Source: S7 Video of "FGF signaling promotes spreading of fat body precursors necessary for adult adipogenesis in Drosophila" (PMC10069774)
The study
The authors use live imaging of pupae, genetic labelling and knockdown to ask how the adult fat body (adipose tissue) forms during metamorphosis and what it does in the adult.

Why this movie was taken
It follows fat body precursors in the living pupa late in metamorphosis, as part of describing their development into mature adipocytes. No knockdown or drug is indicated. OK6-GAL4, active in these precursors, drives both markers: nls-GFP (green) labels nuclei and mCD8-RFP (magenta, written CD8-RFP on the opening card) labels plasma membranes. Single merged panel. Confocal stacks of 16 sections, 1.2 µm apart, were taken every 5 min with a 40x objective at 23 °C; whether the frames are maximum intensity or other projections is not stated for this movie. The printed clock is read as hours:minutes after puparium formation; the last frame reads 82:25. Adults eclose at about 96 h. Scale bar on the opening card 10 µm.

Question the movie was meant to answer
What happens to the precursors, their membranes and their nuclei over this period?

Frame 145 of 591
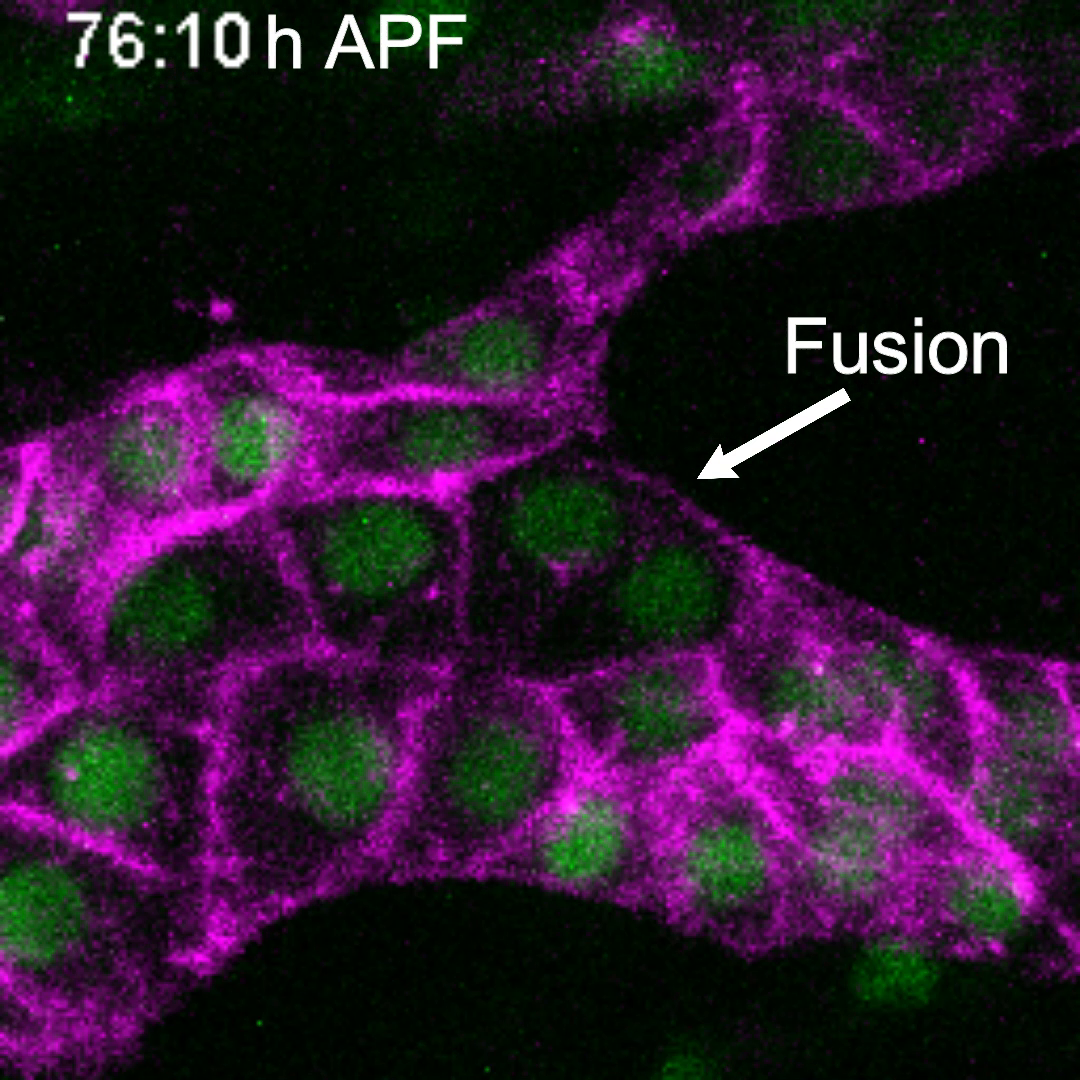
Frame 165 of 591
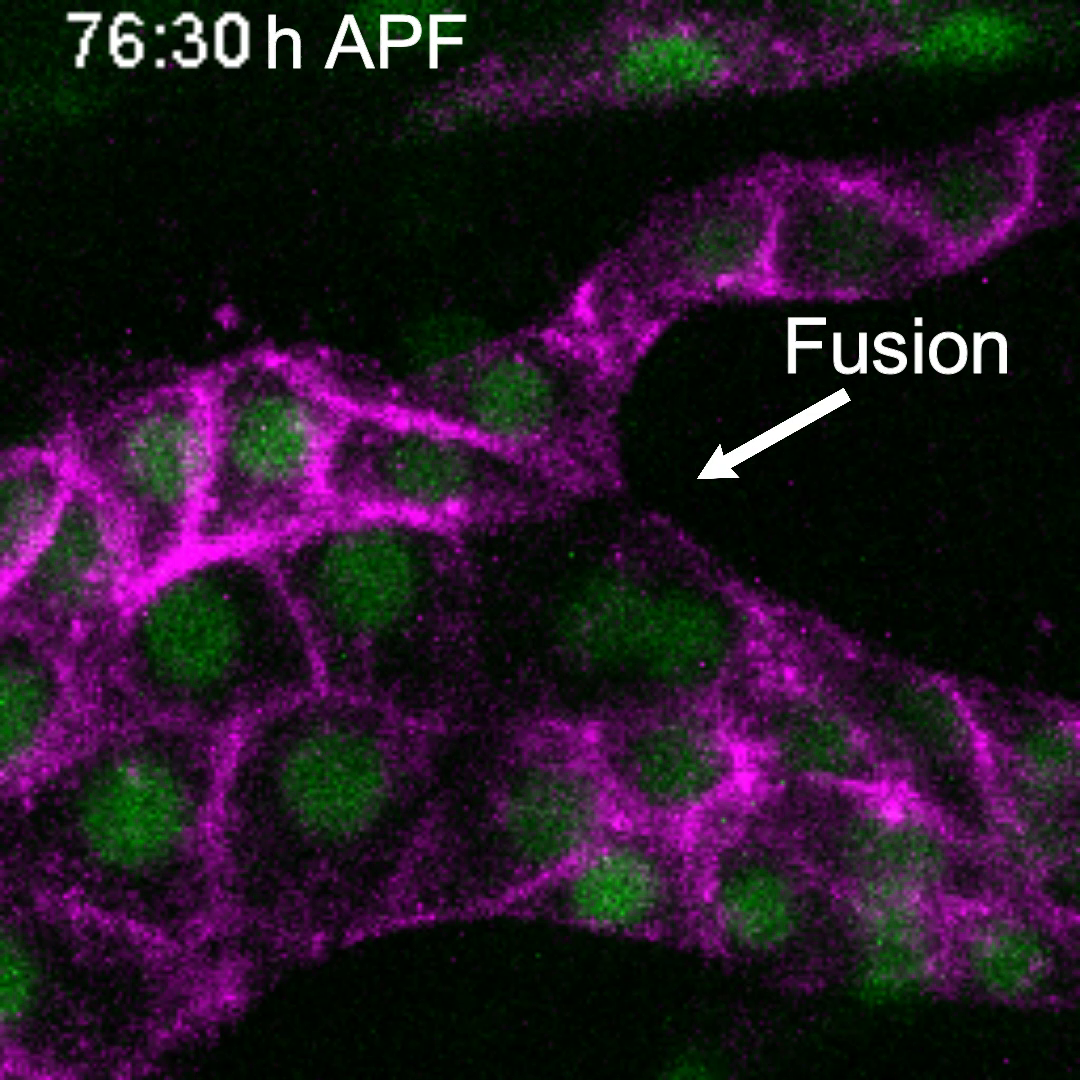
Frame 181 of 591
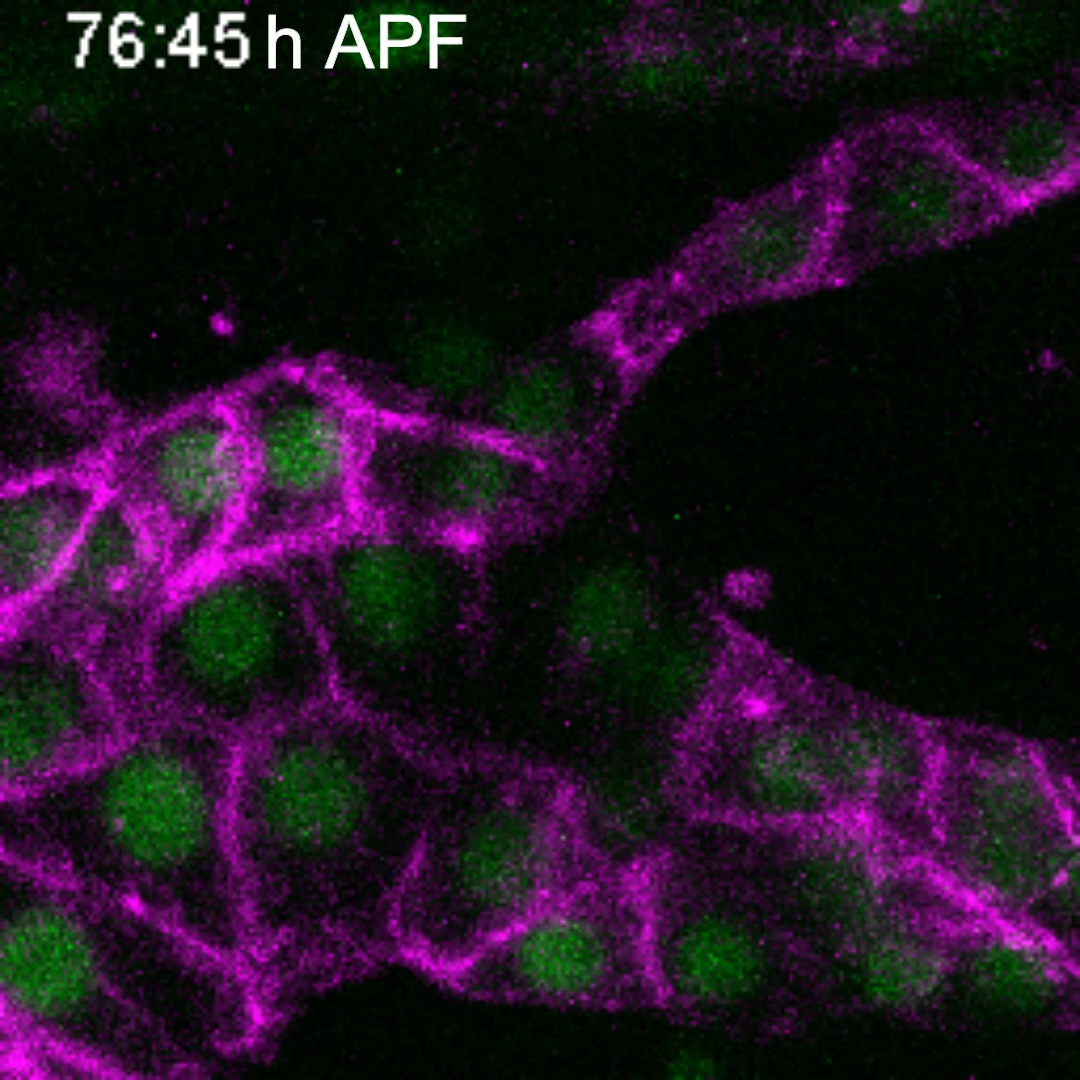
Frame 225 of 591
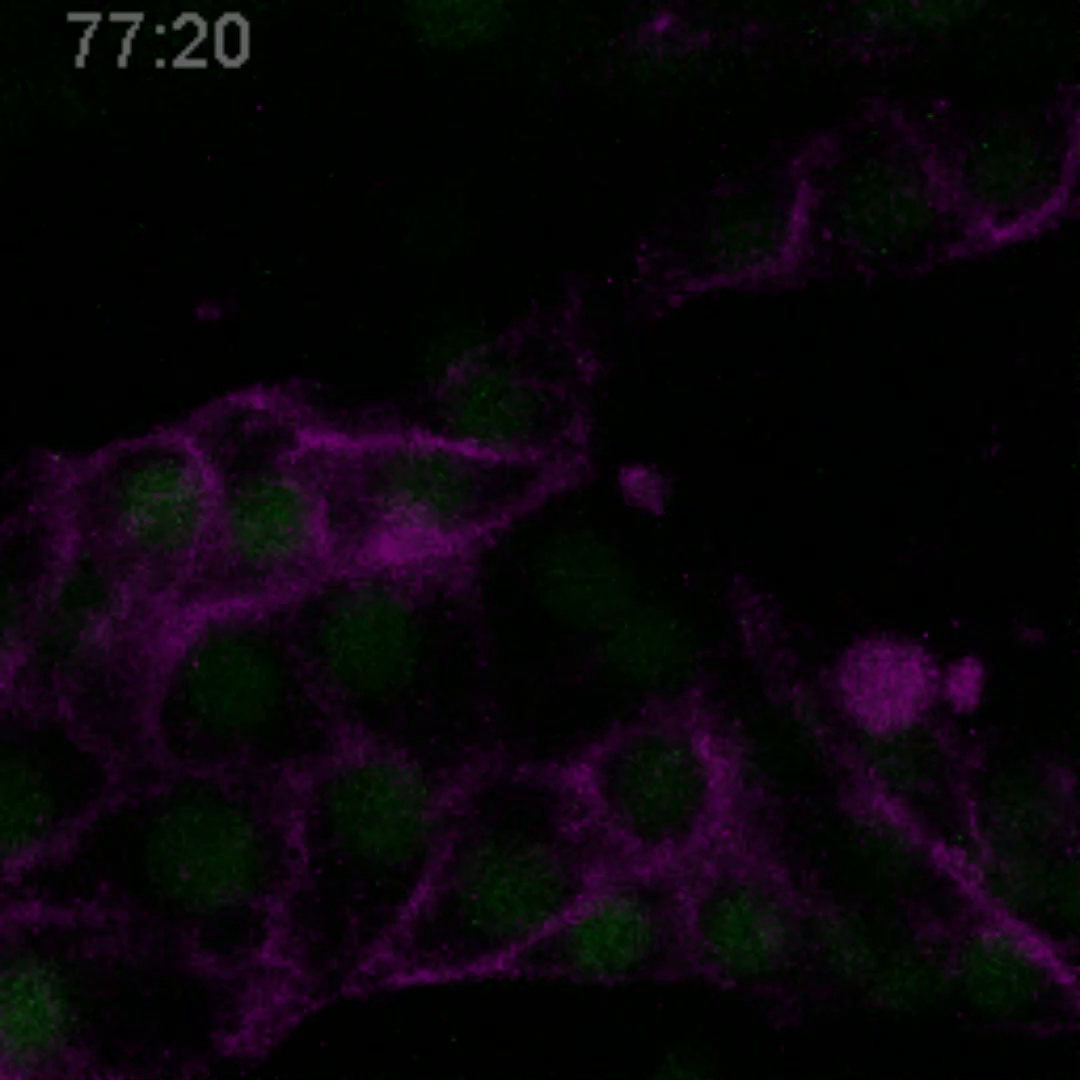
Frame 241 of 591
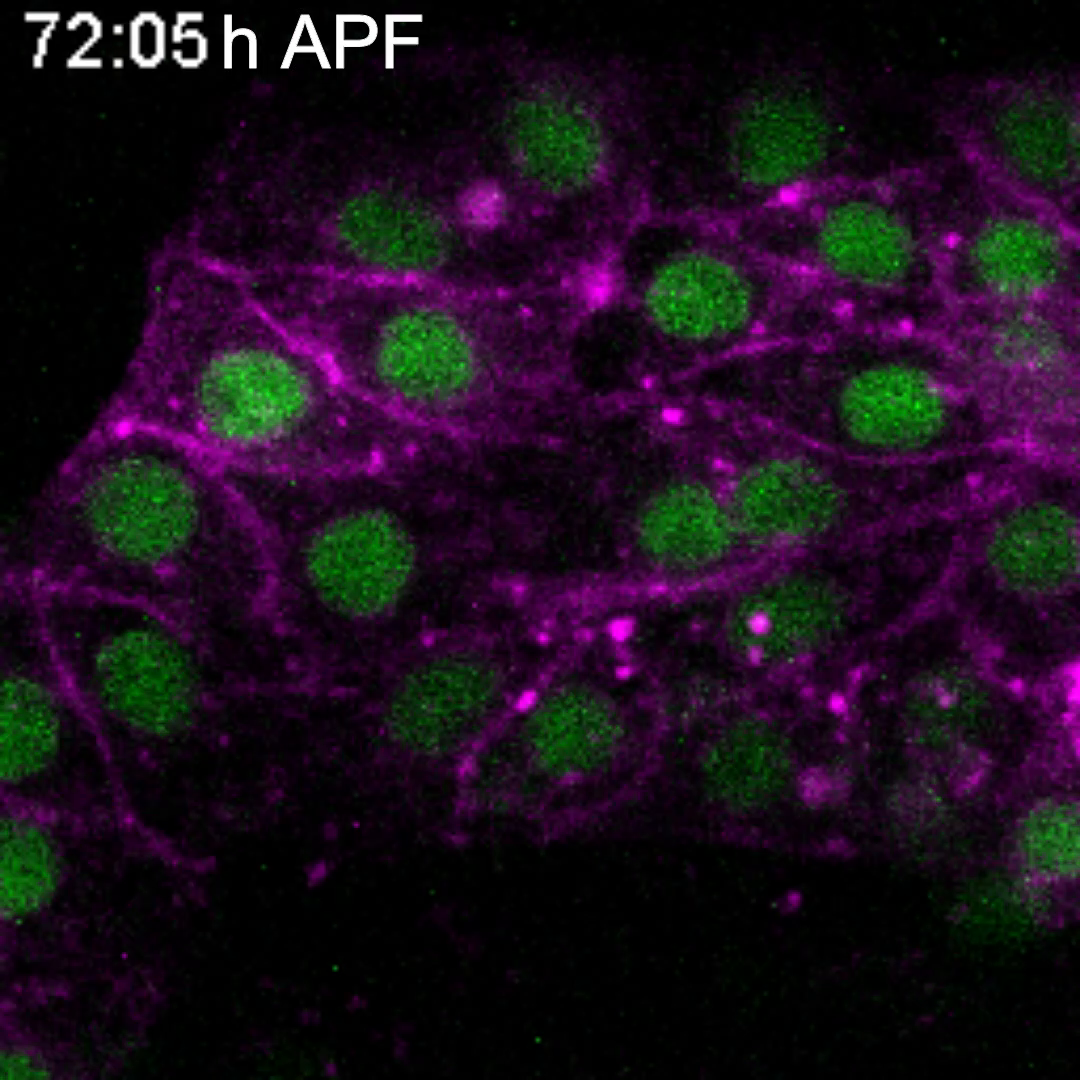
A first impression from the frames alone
Nuclei are drawn together after wall loss at all three sites, with different delays and speeds. Seen: centres close from about 6-9 µm to about 4-4.5 µm only after the wall has broken up. At site 1 most of the move takes about 5 min, at site 2 tens of minutes, at site 3 about an hour with a pause and slight reversal. In the third sequence adjoining walled-off nuclei move apart meanwhile, so general compression does not explain that case. Outlines stay two-lobed. Established: kinesin and dynein position nuclei in other fly syncytia. Inference: a post-fusion nuclear gathering step may exist, or the merged cell simply rounds up.

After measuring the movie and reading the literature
Nuclei pair up after fat cells fuse
In all three filmed fusions of developing fly fat cells, the two nuclei drew together from about 7-9 micrometres apart until they touched or nearly touched in the flat image, more than neighbouring nuclei did; what moves them was not tested.

What could not be tested comes first: depth, the full outline of the merged cell, and the force. This is a flat movie of three author-selected fusions without microtubule or motor perturbation.

Late in metamorphosis, fly fat body precursors fuse. After the wall between two cells disappears, do their nuclei come together? In 3 of 3 marked fusions they do. I tracked nuclei at each true 5-minute time point and fitted each pair with two discs. At site 1 the nuclei are about 7 um apart as the wall goes (76:00), then drop from 6.7 to 4.3 um in one interval (76:10-76:15). Site 2 goes from 9.2 um (73:45) to 3.9 (74:30). Site 3 goes from 6.8 um (81:15) to 4.5 (82:15), with a reversal near measurement noise. All end near one nuclear diameter, about 4.2 um, with two lobes visible.

Of 35 nearby control pairs, which share nuclei and were not all proven unfused, none shortened as much as the fused pair of its clip; medians were 1.00-1.10. The margin is narrow at site 3: ratio 0.70 with six controls, while controls elsewhere reach 0.74. A local deformation map predicts final distances of 6.7, 6.4 and 7.6 um, against 4.3, 4.2 and 4.5 measured. Deformation explains none of site 1, about half of site 2, and has the wrong sign at site 3.

One part of the first reader's claim fails. At site 2 the nuclei were already approaching with the wall intact, from 10.9 to 8.1 um over 75 min, so 'only after the wall has broken up' holds for 2 of 3.

Other evidence against: far walls seem to move inward at site 1, so passive rounding is not excluded; site 1 nuclei overlap in depth; and two pairs with weak or no visible wall do not gather, though I cannot tell whether they are fused. The other movies opened stop before fusion age.

In myotubes, dynein pulls the nucleus of a newly fused myoblast towards those already present (review). That makes a motor plausible here, not shown.

The source paper documents fusion and nuclear number. Fig 7D includes the start of site 1's approach without comment, and I found no passage or plot on nuclear spacing. Adult nuclei in Fig 7B often lie a few um apart, so contact may be temporary.

Verdict: a modest detail, real in three cells in projection, not described in the source; a new case, in adipocytes, of known nuclear movement after fusion.

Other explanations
1. Tissue compression. For: site 2 neighbours compress about 25% and approach begins before wall loss. Against: excess remains; site 3 neighbours spread; site 1 shows no strain. Sole cause about 0.05; contributor at site 2, yes.
2. Merged cell rounding or shrinking carries the nuclei passively. For: far walls appear to move inward at site 1, though the axis also rotates; site 2's tissue edge straightens. Against: at site 3 the wall beside the right nucleus does not follow it inward; its far-left border is unresolved. No full outline was measured, so not excluded; main cause about 0.3.
3. Depth change or foreshortening. For: site 1 fits reach 3-3.6 um, below one nuclear diameter, so the nuclei overlap in depth; projection type is not stated for this movie. Pair/neighbour brightness at site 1 shows no clear step at the approach. Against: sites 2 and 3 end with side-by-side lobes. Main cause at site 1 about 0.2; at all three about 0.05.
4. Random wandering plus selection of good clips. For: n = 3, author-selected; site 3 margin narrow. Against: 3 of 3, 0 of 35 controls. About 0.12.
5. Nuclear fusion: two lobes persist; <0.02.

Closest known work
Nearest opened: PMC9917663, a review citing Cadot 2012 (not opened): in mammalian myotubes the nucleus of a newly fused myoblast is pulled by dynein, Par6 and microtubules towards nuclei already there. Same: nuclear gathering after fusion. Differs: muscle, large existing syncytium, mechanism tested. What is left as new: measurement of such an approach in three fly adipocyte fusions, without mechanism. PMC13597085 (opened by keyword only): in wounded fly pupal epithelium, nuclei of apically shrinking cells move laterally to join neighbouring syncytia (n = 7). Same: fly pupa, nuclear shift at fusion; differs: wound, epithelium, no pair closing in the passage read. PMC4911178 (listing only): nuclear clustering in human syncytiotrophoblast. PMC6491811 (listing only): gamete nuclei migrating together. PMC10069774 (source, opened): adipocyte fusion, no nuclear approach described. Searches on fly fat body listed no report of it in adipocytes.

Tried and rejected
Nearest-neighbour linking with global drift broke up the tracks; replaced by local template matching with snapping to nuclear peaks. The free-radius two-disc fit was unstable at dim site 1; refitted with fixed radius and hand-placed starts. Rejected as sole cause: general compression, clip jump, bleaching. Sought counterexamples: nuclei 9-16 (clip 2) and 10-11 (clip 3) stay about 6-10 um apart with weak or no visible wall, but walls may be out of focus, so undecided. Kymographs tried as a cell-shape test did not give full outlines.

